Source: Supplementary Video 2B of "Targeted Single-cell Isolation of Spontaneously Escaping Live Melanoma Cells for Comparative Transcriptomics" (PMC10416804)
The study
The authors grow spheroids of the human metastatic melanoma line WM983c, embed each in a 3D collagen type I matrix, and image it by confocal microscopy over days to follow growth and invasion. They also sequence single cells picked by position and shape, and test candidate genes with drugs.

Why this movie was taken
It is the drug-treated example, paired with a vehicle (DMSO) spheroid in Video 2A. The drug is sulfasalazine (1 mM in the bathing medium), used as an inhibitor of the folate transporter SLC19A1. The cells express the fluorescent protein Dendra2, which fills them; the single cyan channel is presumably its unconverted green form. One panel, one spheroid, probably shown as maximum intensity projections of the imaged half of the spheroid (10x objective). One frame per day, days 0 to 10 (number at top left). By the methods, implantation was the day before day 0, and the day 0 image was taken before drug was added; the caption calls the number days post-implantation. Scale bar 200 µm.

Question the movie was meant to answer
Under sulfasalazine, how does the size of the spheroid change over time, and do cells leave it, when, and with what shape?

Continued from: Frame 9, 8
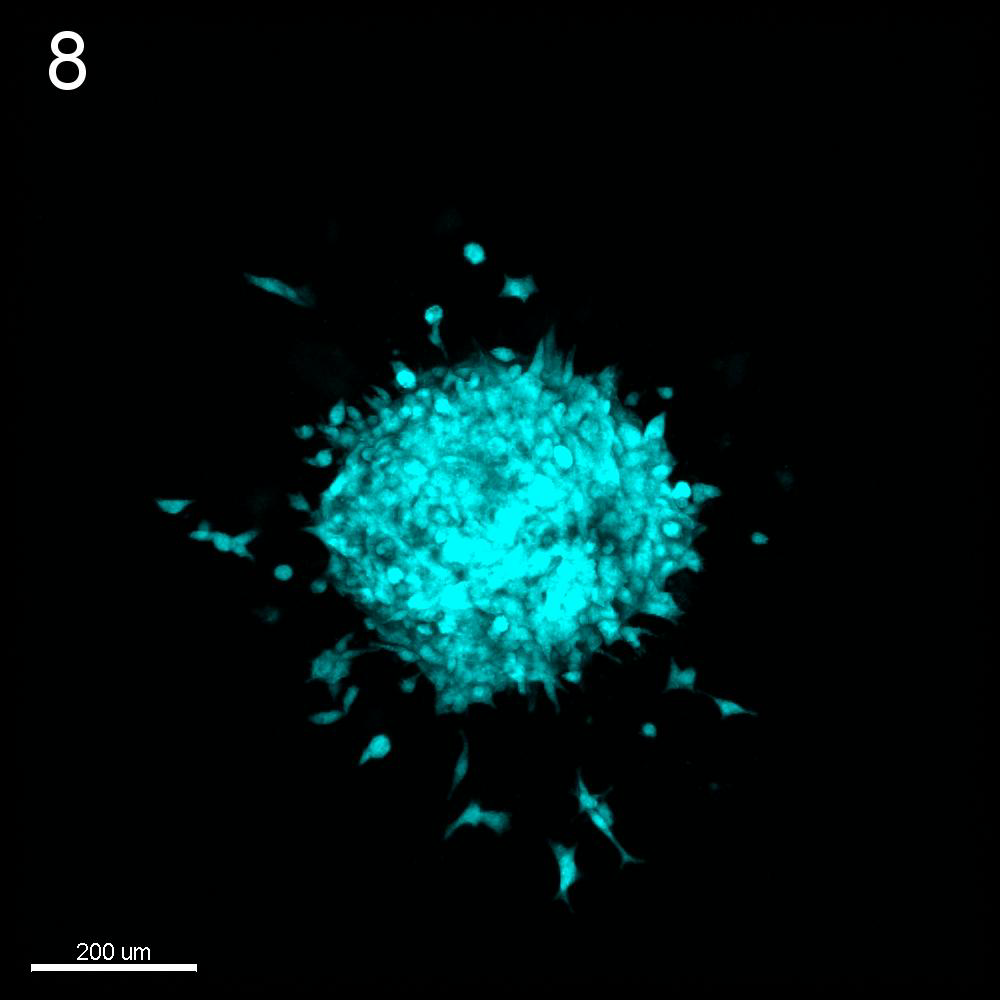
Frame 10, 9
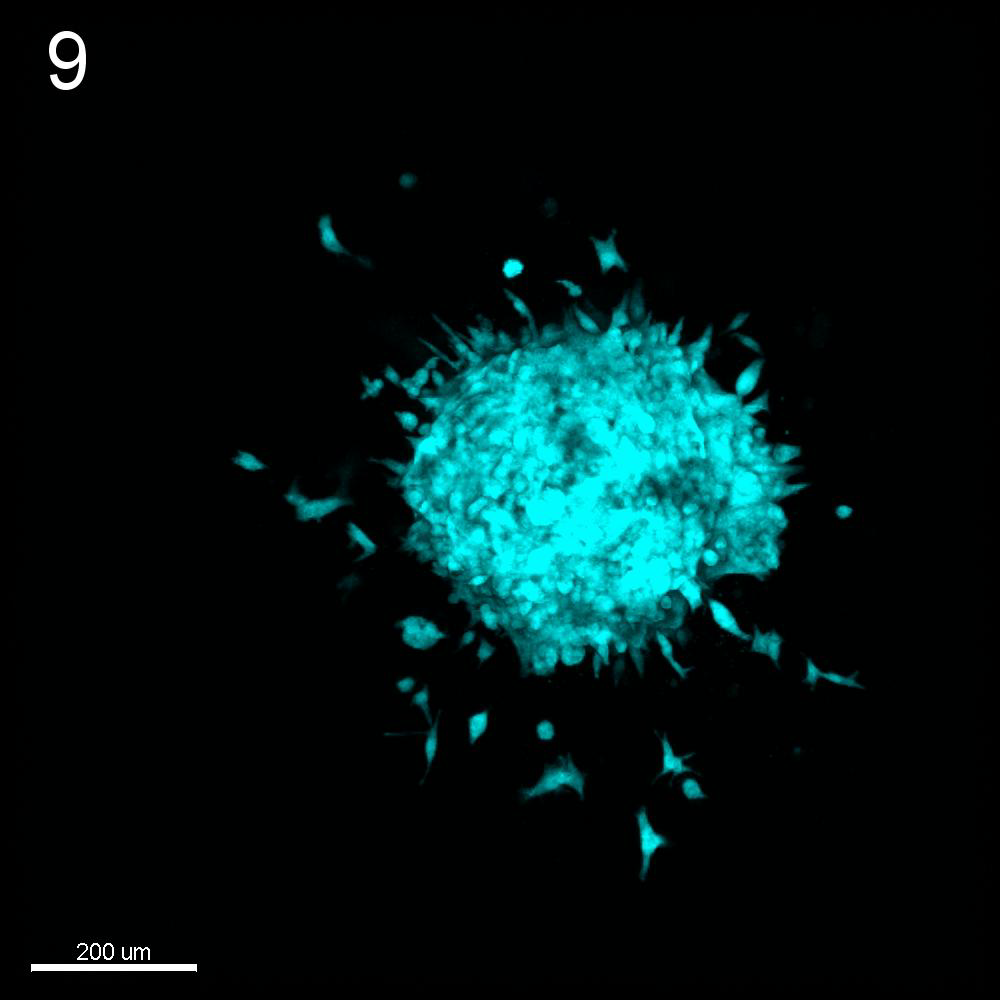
The treated melanoma cells continue to leave and survive in the collagen, but the spheroid barely grows (about 420 by 465 µm). The rim is more bristly, with outward spikes and new spindles beside it. Distant cells are mostly slower: after correcting for the sample's shift, the leader holds near 225 µm. The lone spindle clearly advances, by about 45 µm (2 µm per hour net), to about 190 µm from a rim that has itself spread outward there, so it still trails the leader.

Round cells have different fates. One re-spreads into a spindle, one loses brightness, and the small one from day 8 is now a speck, supporting death. A spindle rounds up where it lay, perhaps to divide. The leader's neighbour is now a forked cell plus a small teardrop, through division or separation of two overlapping cells.

The two dim patches inside the spheroid remain where they were on day 8, and the one near the middle is darker. They could be weakly expressing, loosely packed or dying cells.

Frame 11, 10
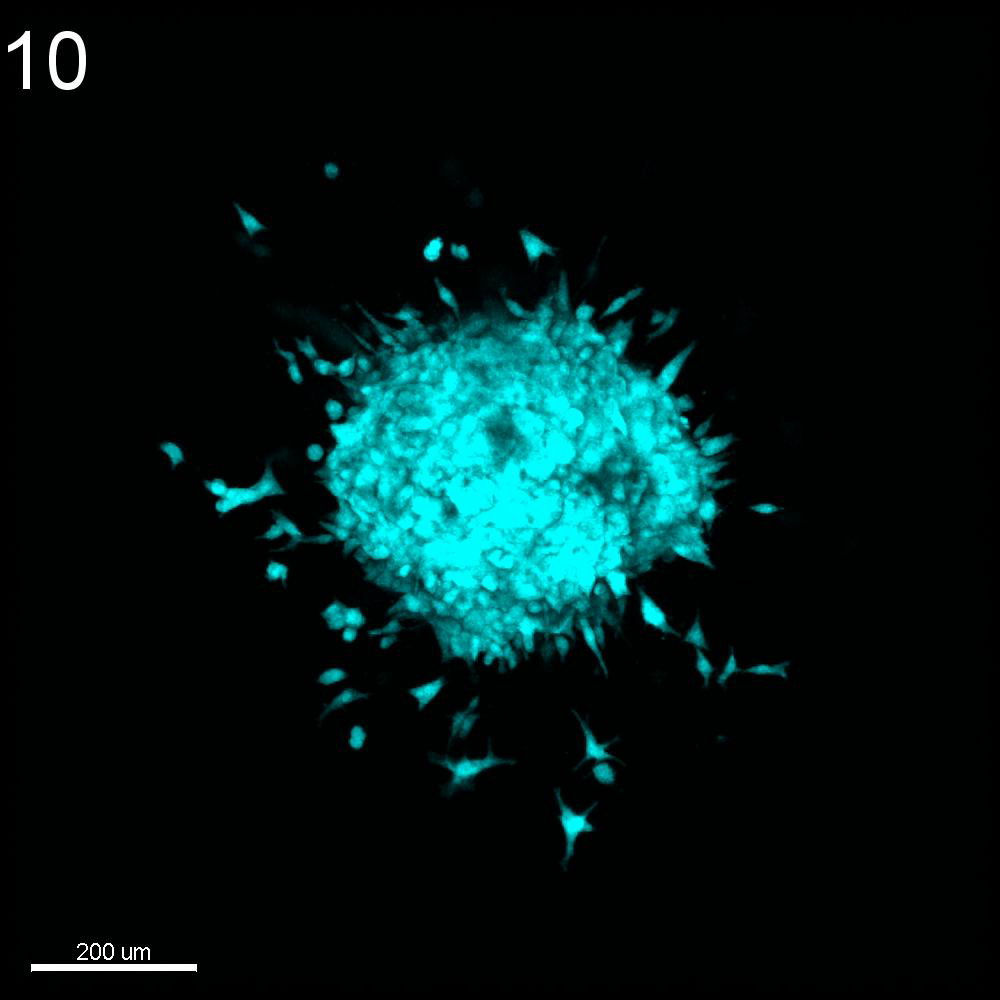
The melanoma cells end ten days under sulfasalazine alive, still leaving and probably still dividing in the collagen, while the spheroid has stopped visibly growing (about 410 by 465 µm). New protrusions and spindles fringe the rim, but after allowing for the sample's shift, the leader and other distant cells stay put, merely reshaping their arms.

A thin, long-armed spindle is now a rounded doublet, best explained by mitosis. A large swollen cell is replaced by a cluster of three or four round bodies, either daughters, separating neighbours or fragments. Two round cells have become a spindle and a forked cell, supporting the view that rounding is often reversible. A nearly invisible escapee is bright again, so fading alone, which I read partly as death, can mean movement in depth.

The two main dim interior patches persist, favouring lasting local loss or loosening of cells, without proving necrosis. The vehicle spheroid of Video 2A has also stopped growing by now, so the late plateau is not a drug signature. Its escapees, however, are mostly round and the farthest lie about 460 µm out, twice as far as here, so treated cells are elongated but stay closer.

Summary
WM983c cells adhere to one another in a spheroid, while rim cells can grip collagen and crawl out. On day 0, before the drug, the spheroid was compact, about 350 µm wide, with no invading cells. Under sulfasalazine, spindle cells were leaving by day 1 and cells surrounded most of the spheroid by day 2. The outermost cell lay about 205 µm beyond the rim on day 3, 170 on day 4 and 225 on day 5, with different cells leading in turn. The day 5 leader then stayed near that distance through day 10, while other cells advanced on some flanks and new cells kept leaving.

The spheroid widened to about 400 by 440 µm by day 5 and 410 by 465 by day 10, so most of its gain came early. Escapees changed shape repeatedly, some probably divided and a few probably died. The likely balance is limited proliferation offset by export and some death. The day 7 image repeats day 6, so one time point is missing. The movie shows neither folate uptake nor proliferation directly.

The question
Under sulfasalazine, the spheroid's projected area rose roughly 1.5-fold over ten days, about 1.4-fold of it by day 5 (compare days 0, 5 and 10). Cells did leave, from day 1, around most of the rim by day 2 and still on day 10. Most were single spindles, triangular, forked or many-armed cells, with teardrops and a minority of round cells (days 2, 5, 8 and 10).

The vehicle spheroid of Video 2A, of similar starting size, grew about 1.7-fold by day 5 and then nearly stopped, so treated growth was slower early but ended only somewhat smaller. Almost no cells had left the vehicle spheroid by day 2; later its escapees were mostly round, outnumbered the treated ones by day 10 (about 44 against 25) and reached about 460 µm. In this pair, treated cells left earlier and elongated but travelled less far. That fits a drug effect on early growth and on mode of invasion, but with one spheroid per arm it does not prove one, nor that SLC19A1 is responsible: sulfasalazine also inhibits xCT, lowering glutathione in mouse melanoma cells [PMC5896924].

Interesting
1. Treated leaders stalled from day 5 near 225 µm and grew several arms (days 8 and 10), whereas vehicle cells went about twice as far. Fading outward cues alone are therefore an unlikely cause; the drug may impair polarity or persistence, or round cells may simply pass through this collagen more easily. The stall is fairly sure, the cause a guess. Hourly tracking with collagen reflection imaging, in replicate spheroids with and without drug, would test it.

2. Treated escapees were mostly elongated and vehicle escapees mostly round (at least half elongated on most days from day 3, against a quarter or less). Rounded treated cells often appeared to re-spread, and some were replaced by doublets, suggesting division in the matrix. The shape difference is clear in this pair; division is probable. SLC19A1 knockdown, folate or cysteine rescue and contractility inhibitors would test the cause, while a nuclear label, EdU and a caspase reporter would separate mitosis, retraction and death.

3. Two dim interior patches lasted from day 8 to day 10. They could be dying, loosely packed or weakly expressing cells, or spaces. Persistence is fairly sure, identity unknown. Optical sections, viability and hypoxia dyes and a nuclear stain would tell.

